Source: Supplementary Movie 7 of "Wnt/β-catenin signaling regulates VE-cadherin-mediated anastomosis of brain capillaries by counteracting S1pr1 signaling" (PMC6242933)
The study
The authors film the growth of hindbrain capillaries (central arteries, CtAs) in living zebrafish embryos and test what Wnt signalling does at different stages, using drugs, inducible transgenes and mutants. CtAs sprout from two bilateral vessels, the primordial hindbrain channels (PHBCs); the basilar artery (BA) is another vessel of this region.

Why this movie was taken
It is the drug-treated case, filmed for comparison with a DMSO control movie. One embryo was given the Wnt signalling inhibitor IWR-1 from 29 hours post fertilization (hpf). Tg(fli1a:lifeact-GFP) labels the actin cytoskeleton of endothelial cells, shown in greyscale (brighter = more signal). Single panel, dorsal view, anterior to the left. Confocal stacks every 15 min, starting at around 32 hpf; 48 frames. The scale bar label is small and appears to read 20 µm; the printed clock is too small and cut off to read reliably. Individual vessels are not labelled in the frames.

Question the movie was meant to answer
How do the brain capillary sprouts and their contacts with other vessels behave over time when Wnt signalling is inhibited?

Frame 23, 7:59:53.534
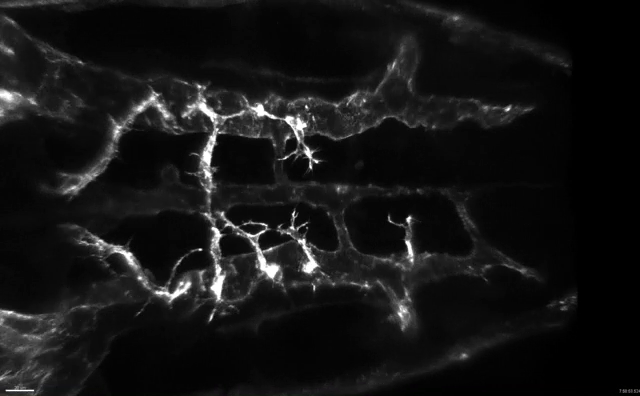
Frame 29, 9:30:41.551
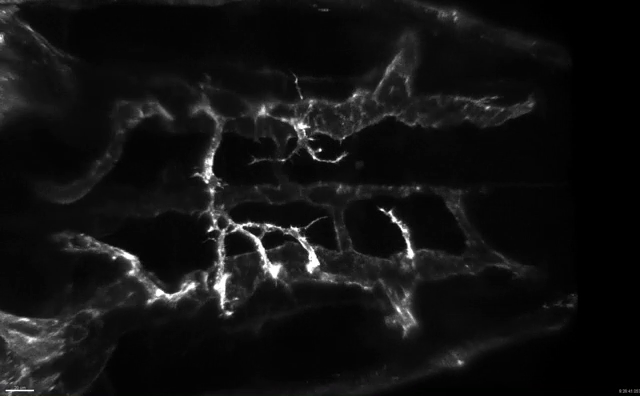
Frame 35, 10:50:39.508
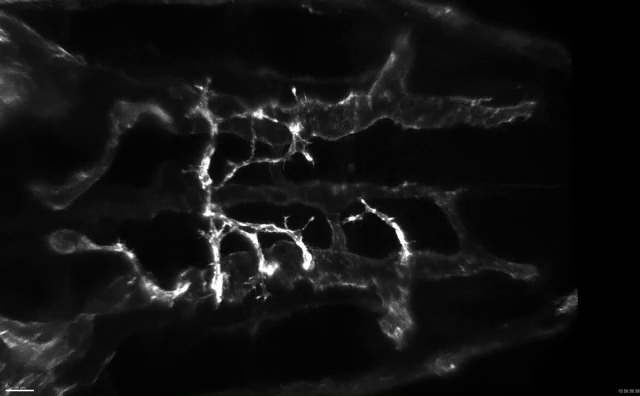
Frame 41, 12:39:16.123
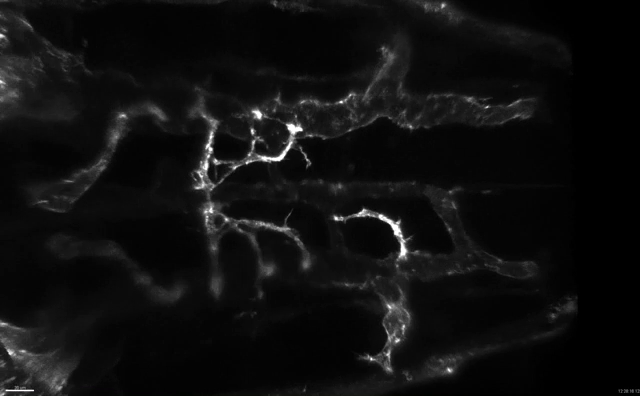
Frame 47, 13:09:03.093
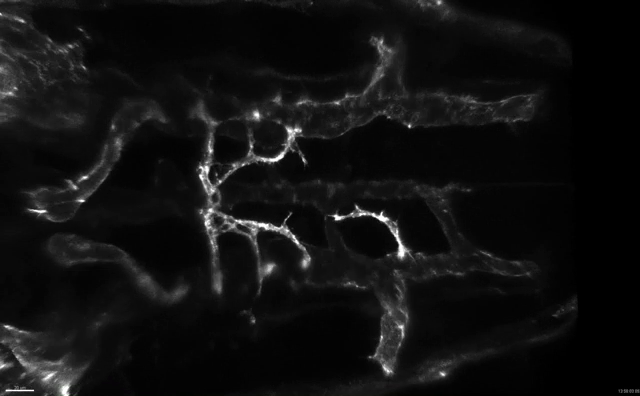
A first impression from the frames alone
Actin foci flank the strand before it opens as a ring. Seen: the joined sprouts narrow to a thin strand across the BA. In frames 39-43 bright lifeact patches sit at both ends of the strand, and from frame 45 the strand becomes a small ring that persists to frame 48. Established: zebrafish tip cells can build junctional rings around luminal pockets. Inference: junction assembly may be slow but still ordered under IWR-1, with actin gathering on both sides before the pocket opens, so the delay would sit at patch-to-ring conversion and not at touching. The BA wall below, or two processes side by side, could mimic the ring.

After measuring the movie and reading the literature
Midline ring is probably a second bridge
In one Wnt-inhibited zebrafish embryo, the thin bridge joining two opposite brain sprouts becomes a small closed loop late in the movie, but the loop probably closes because a second strand appears beside the first, like the multiple contacts the paper already describes, although one actin channel cannot prove this.

The first reader saw actin spots flanking the strand that joins two opposite capillary sprouts over the basilar artery, and then a ring at that strand. Both objects exist, in one embryo; the story linking them is not supported. The decisive tests (z reslice, junction and lumen markers, more events) cannot be run on this movie.

The strand is present from frame 21. A closed loop is seen in frames 44-48. Its side arc stands out by 10 to 41 grey levels in frames 44-47, against 0-1 in 41-43. A contact that opens should push its sides apart, but they stand 12 px apart when first seen and 10-11 px afterwards. The arc follows a short stub in frame 43, and a faint arc on the same side had come and gone in frames 38-40. I infer a second process bridging the gap. Against this, the enclosed area rises from 28 to 53 px, and the end spots dim while the arc brightens, as a real ring could do.

The spots are less specific than claimed. Both are bright by frame 35, over two hours before the loop, and lie where side branches join. They are clipped at display maximum and the focus shifts in frames 37-41, so no lead time can be measured.

Deep holes lasting at least five frames also occur elsewhere: four more tracks in this embryo's lateral mesh and five in the VE-cadherin null embryo, whose anastomosis and lumen formation the authors call completely impaired. DMSO Movie 5 has none at that depth, but it has as many or more holes under looser rules, so I claim no difference in rate. The point is narrower: a lasting lifeact hole does not prove a luminal pocket. None of five other movies showed the proposed sequence, though three are crops.

The paper reports continued filopodia and multiple contact sites after IWR-1, shows multiple small rings in Fig 3b, and draws them in Fig 6g. Either reading, extra bridge or small ring, falls within that, though this event is not described. Patch-to-ring conversion in about 30 min, its failure in rasip1 mutants, and gaps between interlocking filopodia of brain capillaries are also in print.

Verdict: second bridge, about 60%; junctional ring, about 22%; basilar artery wall, about 15%; artefact, about 3%. Where the Wnt-dependent delay sits remains untested here.

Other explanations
1. True junctional ring round a nascent apical pocket, about 22%. For: size possible; hole area rises from 28 to 53 px; spots dim as it brightens; published patch-to-ring change takes about 30 min on average, so it could happen between two or three frames. Against: the sides do not move apart (12 to 10 px); earlier transient arc; no marker. 
2. BA wall or a BA connection seen through the projection, about 15%. For: the loop spans y 190-207, about where the BA lies, and a blurred patch at x 215-222, y 203-208 underlies its lower right corner. Against: the BA wall runs left-right at about 15-30 grey levels; the arc runs top to bottom, reaches 77-94 and follows the strand. 
3. Noise, compression or refocus, about 3%: five consecutive frames, two detectors, steady sharpness. 
Spots as precursor: one event, clipped pixels, branch-point position, and bright over 2 h earlier, so no lead time can be claimed.

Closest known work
Nearest: PMC6242933 (source, opened): same treatment and stage; multiple contacts and small VE-cadherin/ZO-1 rings in fixed IWR-1 embryos. What is left as new is only one live actin example at the midline, unproven as a junction. 
PMC11550478 (opened, passages): live patch-to-ring change in zebrafish in about 30 min with Cdh5 and ZO-1; the patch itself hollows, with no spots at strand ends described in the passages read. 
PMC8380458 (opened, passages): normal patch-to-ring conversion and its failure in rasip1 mutants; so a conversion defect is a known kind of failure. 
PMC6119192 (opened, passages): F-actin protrusions at the poles of existing junctional rings. 
PMC6557217 (opened, passages): fixed CNS capillaries; filopodia from approaching sprouts interlock and the gaps between them coalesce; closest to a loop between two processes; no live imaging or Wnt test. 
PMC11564304 (abstract only): entangled junction interfaces in heg1 and krit1 mutants.

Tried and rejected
Lower spot against the nearby network: rejected, because that reference halves (197 to 109-115) in frames 40-42 with the focus change. Holes per frame (1-15 in Movie 7, 1-19 in DMSO Movie 5): not specific. First tracker (depth over 15, area at least 20 px, at least 4 frames): 7, 7 and 6 tracks in Movies 7, 5 and 12, so no difference between DMSO, IWR-1 and null, and it missed the midline loop. Second tracker (depth over 8, area at least 15 px): 14, 22 and 5 tracks of at least 5 frames, so DMSO has most; the 5, 0, 5 result appears only after adding peak depth at least 40, chosen so that the loop passes. I therefore use it only to show that such deep holes exist in the null, not as a rate difference. Movie 8 as a close-up of this event: view does not match. DMSO Movie 6: the bridge thickens and is a wide lumen by frame 14, with no slow ring stage seen.

